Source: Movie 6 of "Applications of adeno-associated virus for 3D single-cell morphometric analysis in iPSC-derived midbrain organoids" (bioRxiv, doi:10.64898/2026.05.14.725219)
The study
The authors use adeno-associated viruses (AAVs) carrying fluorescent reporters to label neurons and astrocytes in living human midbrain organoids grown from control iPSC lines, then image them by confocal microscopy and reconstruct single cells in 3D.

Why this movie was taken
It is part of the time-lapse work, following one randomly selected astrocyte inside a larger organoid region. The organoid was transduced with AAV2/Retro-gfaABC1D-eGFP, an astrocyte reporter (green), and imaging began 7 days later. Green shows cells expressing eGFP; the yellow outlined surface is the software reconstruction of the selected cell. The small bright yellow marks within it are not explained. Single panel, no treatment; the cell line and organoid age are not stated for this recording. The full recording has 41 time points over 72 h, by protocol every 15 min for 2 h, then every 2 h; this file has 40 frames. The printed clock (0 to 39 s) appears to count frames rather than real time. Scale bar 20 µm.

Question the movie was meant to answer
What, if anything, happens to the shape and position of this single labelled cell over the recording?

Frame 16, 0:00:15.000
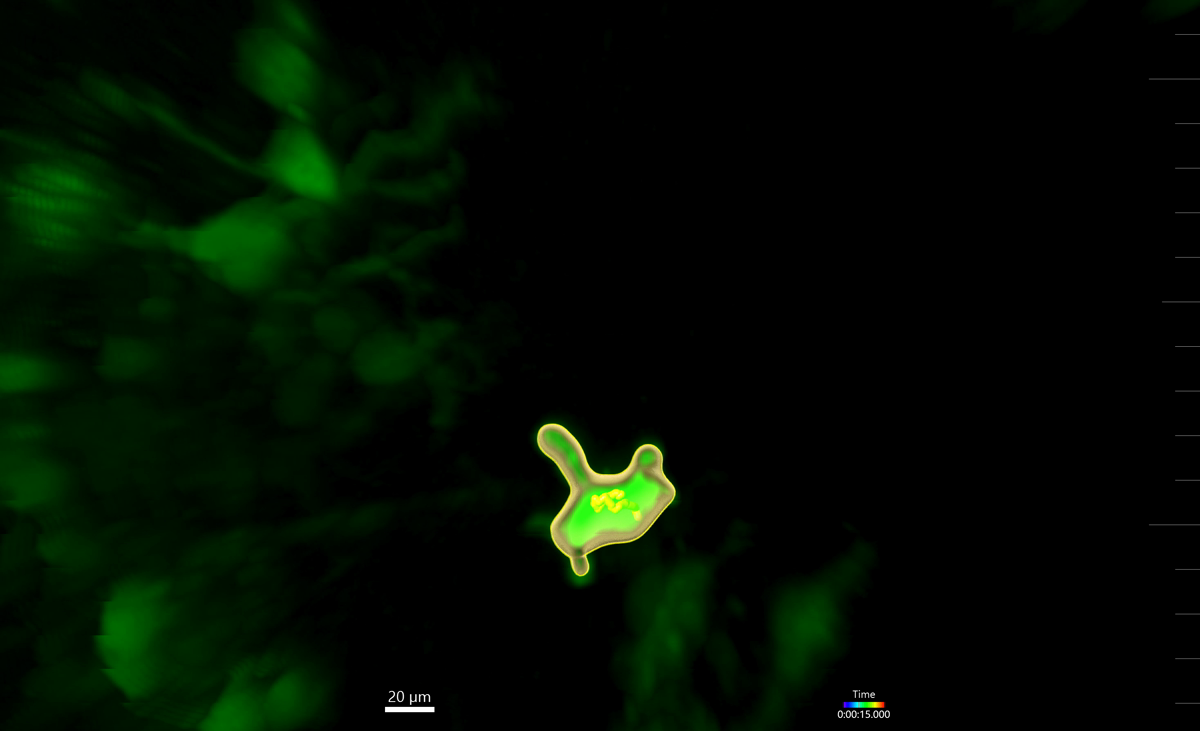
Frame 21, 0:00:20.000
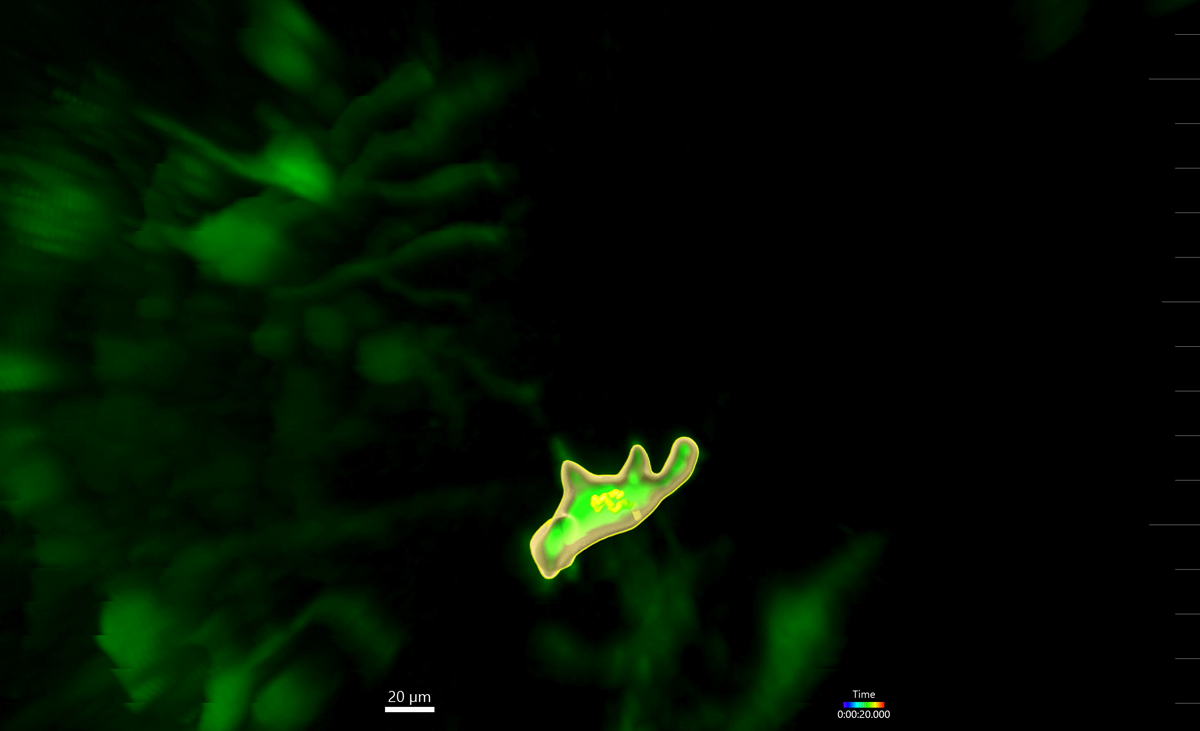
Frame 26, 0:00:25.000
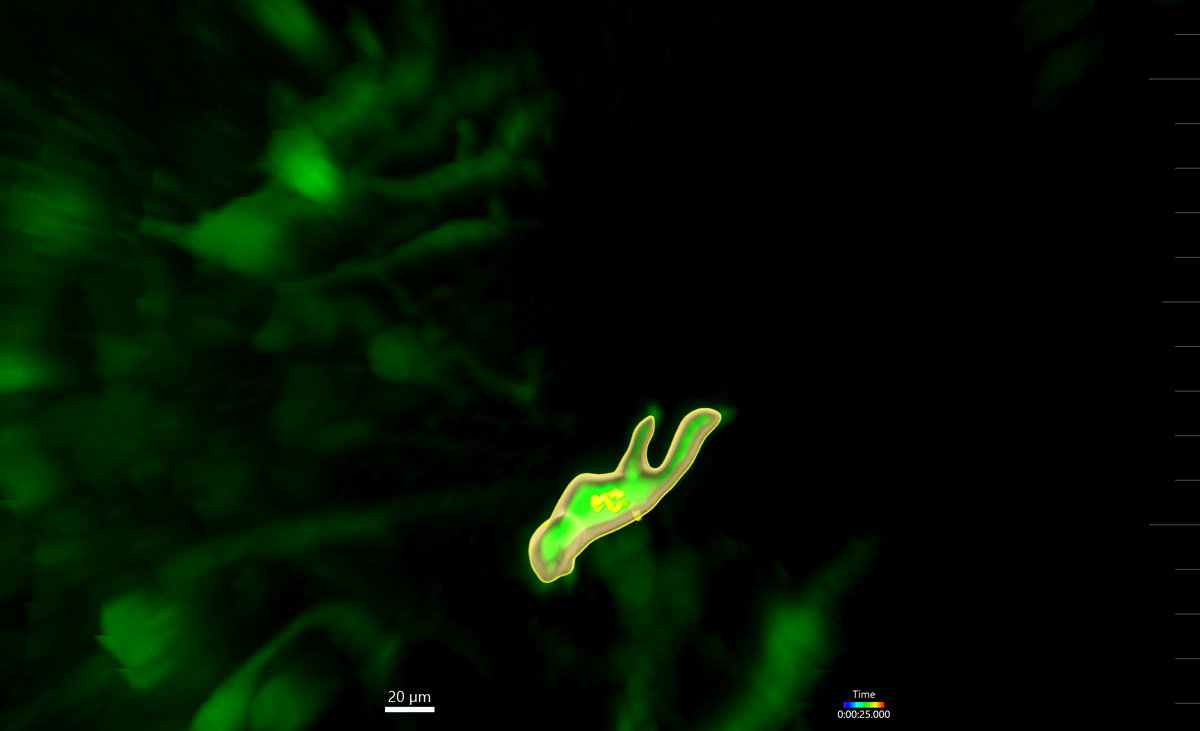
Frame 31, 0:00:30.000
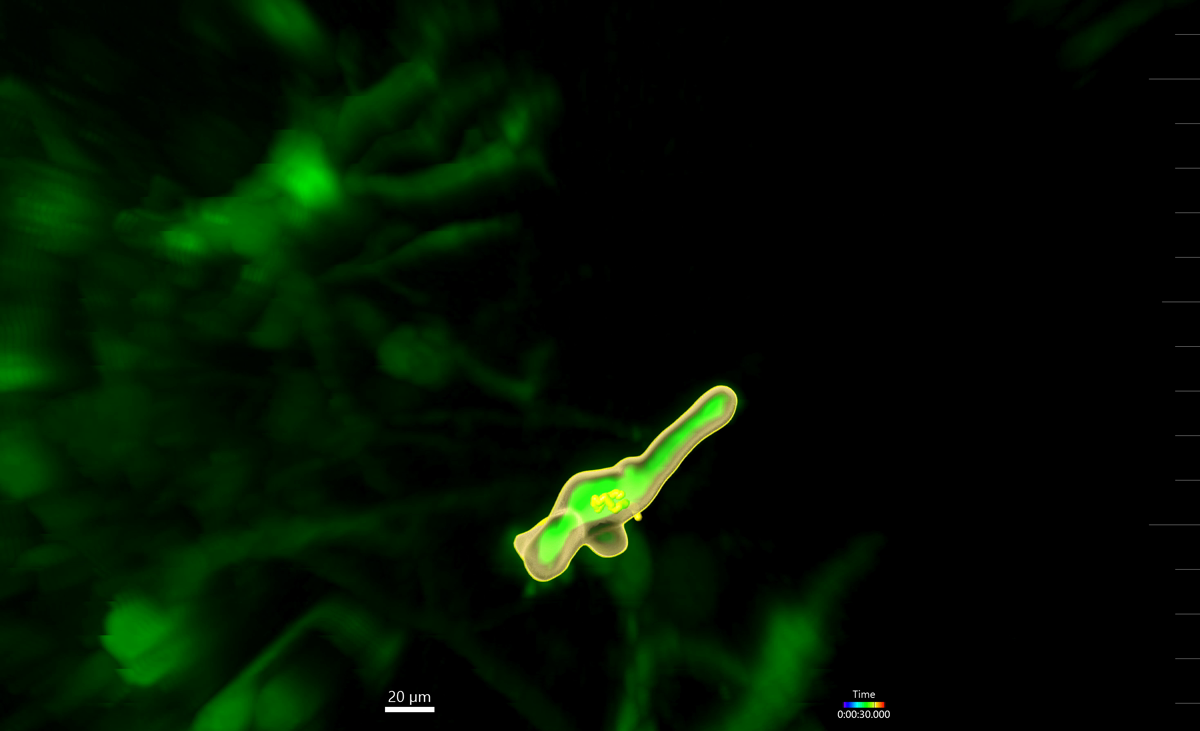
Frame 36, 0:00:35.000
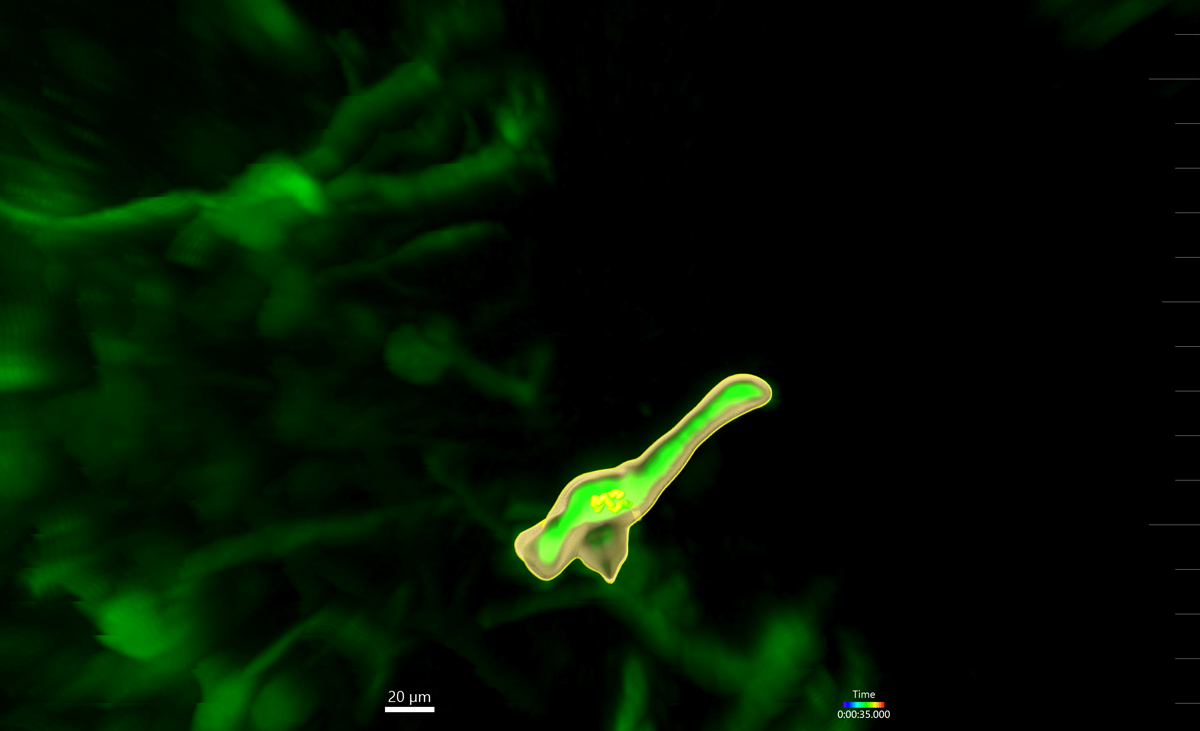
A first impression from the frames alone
Both lost arms collapse as a neighbour's process comes close, while the arm facing open space survives. Seen: the flank arm drops to a stub by frame 21, when a neighbour's thin tip is about 10 µm from its former end. The inner arm collapses at frame 28, as a very faint neighbouring process reaches the same area. The outer arm, pointing into unlabelled space, persists and grows. Contact is not resolved. Known: mature astrocytes occupy largely separate territories, and contact repulsion occurs in several migrating cell types. Inference: two coincidences suggest local repulsion or early territory formation, but two events could be chance.

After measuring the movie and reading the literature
Star cell's arm withdraws after meeting neighbour's tip
In one labelled glial cell of a human midbrain organoid, one long arm pulled back within about two hours of its tip meeting a neighbour's growing tip in the image, and a second collapsed as a thin process arrived, but depth is not visible, two smaller projections were lost without any such meeting, and the cause is untested.

Two tests would decide the question and neither can be run here: tip distance in depth, and retraction against neighbour distance over many arms. What follows rests on two encounters in one cell.

The sequence the reader described is real. A kymograph along the neighbour's process and the flank arm shows two tips growing towards each other. The gap shrinks from 28 to 7 µm over frames 16-20, and at frame 20 the dim edge of the arm meets the neighbour's tip with no dark gap. One frame later, about 2 h, the arm has pulled back 13.5 µm. Meeting in projection therefore precedes withdrawal in 1 of 2 encounters. Drift has stopped by frame 10.

The second encounter is weaker. A thin process, dim but clearly above background, is about 10-15 µm away at frame 27 and reaches the inner arm's site at frame 28, the same frame in which the arm collapses. The arm was already up to 6 µm shorter, and it may have merged into the outer arm. The outer arm, facing dark space, keeps growing.

Is this repulsion? The evidence cannot tell. Four projections of this cell were lost; two coincide with an arriving process, and two smaller ones vanish with none seen. A neighbour's branch facing dark space also shortens. In Movie 5, the single comparable encounter shows a process reaching a neighbour's arbour without withdrawing, while the neighbour's arbour shrinks. The neighbour's tip does stop after the meeting, but its unopposed companions plateau at about the same time. On re-check, one counterargument fell: the lower protrusion after frame 28 begins as a detached outline on the neighbour's body, so it is probably a segmentation error. A rough timing estimate looks improbable by chance, but its windows were chosen after seeing the events.

The simplest account is a multi-armed cell becoming elongated, with the flank arm's loss perhaps triggered by the meeting. Contact and cause are inferred, not seen.

The paper says only that astrocytes move and change shape, and plots displacement, speed and sphericity; its supplementary figures show other experiments. The nearest work, in rodent culture, describes branches avoiding each other, with crossing branches not withdrawn. Prompt withdrawal on contact is known in oligodendrocyte precursors, and a review argues against it for astrocytes. What is left as new is one well-ordered event in human tissue. Measuring the original z-stacks for many arms against shuffled pairs would settle it.

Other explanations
1. Intrinsic polarisation (about 45%). For: side arms go one by one as the outer arm lengthens; 2 of 4 losses without an arrival. Against: does not predict head-on closure with withdrawal in the next frame.
2. Random turnover and chance (about 15%; with 1 makes 60%). For: 2 events, 2 h sampling, dense growth on that side. Against: a crude timing estimate (uniform onset) gives 2/24 for the flank and 3/18 for the inner arm; but the windows were chosen after seeing the events, so this is not a significance test.
3. Contact or proximity repulsion (about 30%). For: 2 of 2 long arms lost coincide with an arrival; 1 of 1 facing dark space survives. Against: items listed above.
4. Depth or rendering (about 10%). For: single projection; the inner arm may have merged into the outer arm (bumps at frame 29); the surface software demonstrably absorbs neighbour signal at frames 28-29. Against: flank withdrawal is also visible in the raw green halo and is progressive over frames 20-24.
5. Mutual arrest: the neighbour tip stops and forms a bead from frame 21, but other branches with nothing labelled ahead plateau around frames 20-25, so arrest is not contact-specific.

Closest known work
Nearest: PMC9028504 (opened, passages): time-lapse of rodent neuron-astrocyte co-culture; branches grow where others are absent, and contact- or proximity-mediated repulsion is proposed. Same: neighbour-aware astrocyte branches. Differs: flat culture, and branches that crossed others did not retract. Left as new: one withdrawal of an extended arm after a projected tip meeting, in human 3D tissue.
PMC8766310 (opened, passages): review; oligodendrocyte precursors retract on contact, astrocytes overlap then prune gradually, argued not to use contact-mediated repulsion.
PMC13366563 (opened, passages): S1PR1 and competition-driven astrocyte tiling in mouse cortex; no matching live retraction in passages read.
PMC9630450 (opened, passages): erratic migration of astrocyte progenitors with short processes in several directions; supports intrinsic turnover.
PMC4181976 (abstract only): oligodendrocyte precursor processes retract on contact with motor exit point glia in zebrafish.

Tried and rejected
Drift and repeated frames: rejected. Thin process as noise: rejected. First neighbour-tip threshold (15-20) missed the dim process; 8 used instead. The later tip reading (38.4 µm from frame 21) is capped by the search window and is not used. Neighbour arrest as a contact signature: rejected. Lower protrusion as a counterexample: withdrawn as probable segmentation of neighbour material. Early bottom-left arm as a neighbour-free loss: withdrawn, because it reshapes into the lower-left lobe. Timing probability: post hoc, not used as a test. A second view for depth: none found.

